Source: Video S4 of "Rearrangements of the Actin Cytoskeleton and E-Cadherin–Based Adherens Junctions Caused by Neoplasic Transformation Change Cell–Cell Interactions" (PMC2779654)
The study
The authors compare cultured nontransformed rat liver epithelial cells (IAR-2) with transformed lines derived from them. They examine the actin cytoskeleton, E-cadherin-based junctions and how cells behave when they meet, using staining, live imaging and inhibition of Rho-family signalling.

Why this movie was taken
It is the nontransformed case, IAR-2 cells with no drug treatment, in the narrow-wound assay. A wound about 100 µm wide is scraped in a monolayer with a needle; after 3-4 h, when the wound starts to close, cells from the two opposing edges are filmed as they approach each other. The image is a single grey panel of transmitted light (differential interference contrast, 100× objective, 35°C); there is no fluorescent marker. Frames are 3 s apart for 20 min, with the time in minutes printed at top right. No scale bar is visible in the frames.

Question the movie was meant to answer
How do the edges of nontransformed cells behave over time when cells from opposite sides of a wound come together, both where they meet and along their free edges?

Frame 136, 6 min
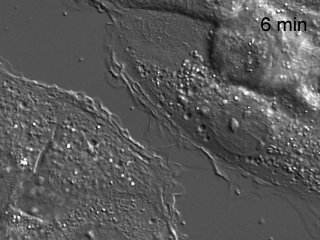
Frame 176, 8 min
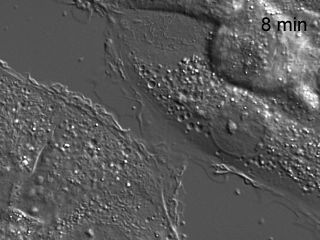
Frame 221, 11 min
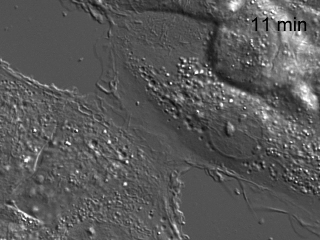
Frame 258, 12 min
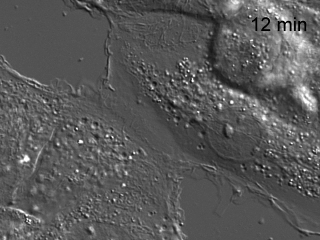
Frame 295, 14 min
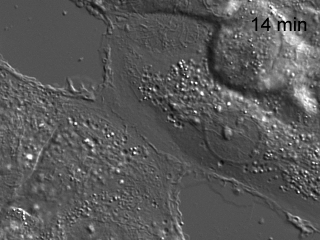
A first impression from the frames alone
The contact goes quiet before it has a visible border: touch, ridge burst, silence and seam come in separate steps. Seen: the upper cell's lamella reaches the lower cell at about 6 min. The lower cell then raises a thick ridge for roughly a minute and a half. The ridge breaks up near 8 min, ruffling is almost gone by 12 min, and a continuous line replaces scattered contour pieces only at about 13-14 min. Inference: suppression of protrusion may not need a finished junction. Early low-density E-cadherin engagement or loss of the marginal bundle could stop ruffling first, with cadherin and actin gathered into a line afterwards. The ridge burst after touch could be a brief Rac response to contact, or simple collision and lifting of two lamellae.

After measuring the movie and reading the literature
Cell edges calm before a full border shows
In one pair of normal liver epithelial cells meeting across a wound, the touching edges stopped ruffling within minutes, while the visible border sharpened at about that time in one stretch and later in another, and the bright "burst" at first touch looked like the ruffles made before touching.

No second nontransformed DIC collision is available, and cadherin, actin and Rac were not imaged in this movie. The order of junction assembly and the cause of quiet are therefore untested. Everything below on timing is one contact between two cells.

The first reader saw four separate steps: touch, ridge burst, silence, seam. Silence is real, the late seam is partly real, and the burst and the clean separation are not well supported.

Touch is spread from about 5.8 to 9 min as the contact zips sideways. The ridge that follows belongs to the lower cell's normal ruffle cycle: 2 of 3 whole-front pulses precede touch and the one at touch is smallest. Only 1 of 4 segments has a slightly larger pulse at touch, and the free edge of the same cell pulses as strongly. Local activity does rise near frame 147, to about its pre-contact maximum, so a small contact effect is not excluded.

Ruffling at the contact then falls by 90% at 9.6-12.0 min in 5 of 5 segments. Two of four free-edge boxes stay active or rise; two weaken, as the paper also reports on average. In transformed cells, 1 of 1 control contact box shows no such fall.

The seam depends on where one looks. In one half of the contact it trails 90% quiet by 1.7-4.2 min at all four thresholds. In the other half it is already above threshold before quiet is complete, though old ridges may contribute. The full line is reached near 14 min, with pieces visible earlier. This is not one sequence for the whole contact.

DIC contrast does not date a junction. In one other nontransformed pair, GFP-E-cadherin forms a short line within 1.5-4 min of the first frame (Fig. 6A), while protrusion in 25 cells falls mainly at 5-15 min. That comparison across cells favours early cadherin, but cannot order events within a pair. The paper's drug figures add that cadherin lines form with Y-27632 although the contact does not go quiet: a line is not sufficient for quiet. Whether it is necessary stays open.

The source paper already describes this delayed contact paralysis, very probably in this field (Fig. 4A), and proposes marginal-bundle tension as cause. PMC7140442 shows the reverse, protrusions returning as linear junctions fragment. What is left is fine, position-dependent timing in one contact. DIC with GFP-E-cadherin at 3 s on many pairs would decide it. I score it low.

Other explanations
1. Suppression precedes completed junction line assembly (about 10%). For: robust lag in 1 of 2 halves. Against: no lag in the other half; DIC does not report cadherin; S8 shows early lines. Relevant but not decisive: with Y-27632, IAR-2 cells still form cadherin lines (Fig. 8) but do not become quiet (Fig. S5), so line and quiet can be uncoupled; a line is not sufficient. This does not show whether it is necessary.
2. Ridge as a contact-induced Rac response (about 5%). For: local activity rise near frame 147; 1 of 4 segments slightly above earlier pulses. Against: 2 of 3 whole-front pulses come before touch; free edge pulses equal or larger. Rac untested.
3. Lamellae lifting on collision adds to the frame 141-167 folds (about 15% as a contribution). For: folds sit where lamellae meet. Against: not needed.
4. Late seam from focus change (about 10%). For: seam fades at frames 256-266. Against: steady granule sharpness.
5. Tension of arc-like marginal bundles causes quiet (the authors' model, Fig. 11): plausible, untested here; weakening of 2 of 4 free edges fits it.
Percentages are judgements and rivals 3-5 may act together.

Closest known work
PMC2779654 (source; opened in parts): nearest. Same cells, very probably same field; reports delayed contact paralysis, lateral expansion, cadherin lines, and uncoupling of line from quiet by Y-27632. Left as new: only the position-dependent timing of the DIC border against quiet, n=1 contact.
PMC7140442 (opened by search terms): established IAR-20 contacts are quiet with thin "scars"; EGF brings protrusions back in 5-10 min while bundles and linear junctions fragment. Same link, reverse direction; no new collision timing in the passages read.
PMC12783686 (abstract only): cadherin/catenin clusters seed nascent junctions; no ruffle timing.
The source's ref. 32 (bundle disruption and halted retrograde flow at contacts) was seen only through the source text.

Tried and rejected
Speck-based drift estimates failed once cells entered the boxes. A free minimum-cost path locked onto lower-cell texture and gave near-full continuity at all times. Per-segment backward traces locked onto older ridges in many segments; strict onsets of 12.9-13.9 min at s=63, 68 and 73 favour a lag, while s=53 gave 11.2 min. My first draft's single "2-3 min lag" for the whole contact was rejected: the added test shows it depends on position and threshold, with whole-contact times running from always present (75th percentile) to 14.0 min (99th). Background-speck sharpness was contaminated by cell entry. In S5, one box (late left) does fall from 10.4 to 3.4, but as a lamella edge leaves it; this was not used as evidence of quieting, and box choice limits the control. S8 line length is noisy from exposure changes. The small rise in contact activity after frame 300 goes against lasting full silence and may be granule motion. Searches did not return the classic Rho/Rac contact-expansion or ras-transformed lamella papers.

